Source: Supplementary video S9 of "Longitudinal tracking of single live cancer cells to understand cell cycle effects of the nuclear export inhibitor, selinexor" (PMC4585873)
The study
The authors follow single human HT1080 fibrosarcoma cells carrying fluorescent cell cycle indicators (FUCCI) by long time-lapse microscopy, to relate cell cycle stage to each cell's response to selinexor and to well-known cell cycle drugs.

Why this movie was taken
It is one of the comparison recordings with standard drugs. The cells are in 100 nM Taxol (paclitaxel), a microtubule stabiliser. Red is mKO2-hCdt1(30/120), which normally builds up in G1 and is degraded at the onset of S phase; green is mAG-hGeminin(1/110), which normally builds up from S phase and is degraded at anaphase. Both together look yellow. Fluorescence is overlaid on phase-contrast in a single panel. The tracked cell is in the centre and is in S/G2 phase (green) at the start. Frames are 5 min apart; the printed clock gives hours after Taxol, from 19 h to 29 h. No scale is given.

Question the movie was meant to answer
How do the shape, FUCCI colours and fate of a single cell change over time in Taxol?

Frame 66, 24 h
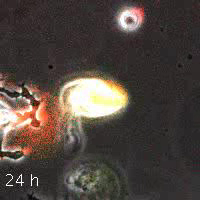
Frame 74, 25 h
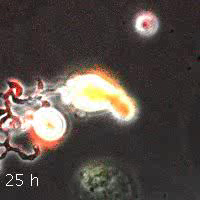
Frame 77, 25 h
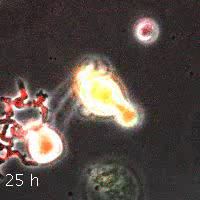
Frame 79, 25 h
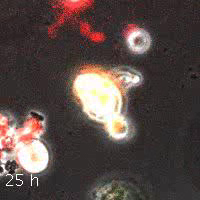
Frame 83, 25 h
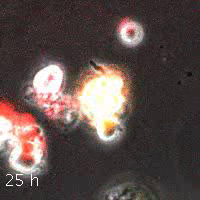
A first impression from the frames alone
The knob may be one lasting structure carried round the cell in a nearly complete turn, not a series of unrelated blebs. Seen: read in order, the lobe moves one way round the outline. It tapers to the right at frame 66, lies lower right at 73-77, at the bottom at 83-94, lower left at 97, left at 100-103, upper left as a small vesicle at 104, at the crown at 107, upper right at 109-110 and right at 114-115. Notes 16-17 took lobes in new places as evidence against one persistent contractile band, but only 'unless the cell rotated'. This ordered progression is what rotation would give. Inference: a stable weak spot or constricting ring persists for about four hours while the body turns. A contractile wave travelling round the cortex would look the same. Against rigid rotation, the stalk does not keep a fixed angle to the knob, and the refractile neighbour moves round the cell the other way at frames 110-121.

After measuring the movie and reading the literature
A lasting knob turns around a drugged cell
In the one Taxol-treated cell filmed, a necked knob can be followed for about three hours as it drifts half-way round the cell, but whether the same knob completes the full turn could not be shown because the trail breaks for about ten minutes.

A cell held in mitosis by Taxol usually rounds up, waits, and slips out or dies. This HT1080 cell rounds at about frame 25 and from frames 64-66 grows a taper that becomes a necked knob. The first reader proposed one structure carried round the cell in nearly a full turn.

What failed comes first. The full turn needs the knob to be the same object before and after frames 103-105, and that could not be shown. A tracker run backwards from 116 loses the late lobe at about 108 and never meets the forward track. Linking them needs about 100° between 102 and 105, against about 5° per frame before. Frame 104 has two candidate spots beside a newly arrived neighbour, and at 105-107 two prominent lobes coexist. I give 0.25 that it is the same lobe.

What holds is a half-turn in 1 of 1 Taxol cell. The orange, phase-dark core is visible in consecutive frames, except for the red drop-out at 67. Seeded once at 71, the tracker followed it to about 102. It moved about 180° clockwise in about three hours, with a near-stall at 82-93 and small reversals. Unrelated blebs do not explain that interval.

Does the cell rotate? The outline's axis turns with the knob, but the knob is part of the outline. Independent landmarks came out against rigid rotation: the filament base and later the neighbour move the other way (eye-read), though both may flop or roll. The texture test was uninformative. In S8, the one other mitotic-arrest movie (Kinesin-5 inhibitor), the core axis turns clockwise by about 300° in nearly nine hours, with reversals and late jumps, and its terminal lobe moves along until it fragments. So slow turning occurs in that cell; neighbours or medium could drive it. Sampled frames of S6, S16 and S18 show no such lobe, weakly.

The passages and Figs 1-2 of the source paper that I read treat only colour change, arrest and death. Prolonged furrowing in Taxol is known: PMC2705188 saw contraction in 20% of 57 NIH3T3 cells, one for 4.5 hours. Travelling cortical waves are known, with periods of minutes. What remains new is the persistence and slow one-way drift of one lobe in one cell, with a similar lobe in one Kinesin-5-inhibitor cell. That the neck is contractile, and what turns it, is untested; labelled myosin, spindle and a surface bead at one-minute intervals would settle it.

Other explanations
1. Travelling cortical wave or migrating furrow. For: knob and other landmarks move in opposite directions. Against: the periodic waves in PMC8982894 have periods of 80-150 s, against hours here, and a fast wave would not give small consistent steps over 37 frames. Slow furrow migration is untested (0.3 as the main cause of movement).
2. Unrelated successive blebs. Not supported for 69-102. For the 103-107 handover it is favoured: several lobes coexist at 105-107 and 113, and the jump needed is about 100° in 15 min (0.6 that the late lobe is new, 0.25 same, rest unresolved).
3. Ordinary apoptotic blebbing. Small blebs from about 82 fit, and the authors score blebbing as apoptosis. It does not by itself explain a 3-h knob that begins before the bubbling, although a dying cell might stabilise one. The time of death is not marked, so this is not excluded as the setting.
4. Pushing or torque from neighbour, debris or medium. Debris and neighbours drift and touch the cell, and the centred crop hides lab-frame movement. Could explain the turning without cell-made force (0.3 as a contributor).
5. Cytokinesis after anaphase. Unlikely, since green persists, but saturation prevents quantitative proof.

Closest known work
PMC2705188 (opened): nearest. 20% of Taxol-treated NIH3T3 cells (n = 57) failed to form a spindle and contracted during mitotic arrest; the illustrated one 'furrowed for 4.5 hours'. In the similar nocodazole contractions RhoA and myosin lie in the invaginations, contraction needs RhoA/ROCK/Ect2, and the authors say it is not blebbing. Same: Taxol, mitotic arrest, hours of constriction. Differs: multiple random locations for nocodazole, no single lobe followed round the cell in what I read, cells flattened rather than died; monastrol (Kinesin-5 inhibitor) alone gave no contractions in 89% (n = 65), whereas the one K5I cell in S8 shows lobes. Left as new: persistence and slow one-way drift of one lobe in one cell.
PMC8982894 (opened): contraction waves travelling round mouse blastomeres, periods 80-150 s; same geometry, far faster.
PMC4328143 (abstract only): zebrafish 'stable-bleb' cells with one lasting balloon-like shape; migrating, not mitotic.
PMC10778383 (abstract only): induced HT1080 blebbing, not mitotic arrest.

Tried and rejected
Polar phase-texture correlation excluding the knob, to read body rotation independently: summed to +273° while the knob moved about -180°, matches often 0.1-0.5, correlation with knob steps 0.05. It recovered only a synthetic rotation and was never shown to find a real one, so it is uninformative rather than evidence of counter-rotation. Automatic hole detection gave too many candidates and its output was cut off. Automatic dark-filament detection missed filaments visible by eye, so landmark angles are eye readings. The outline axis after 103 is contaminated by the touching neighbour. FUCCI intensity in the knob was not interpreted because of clipping and phase overlay.

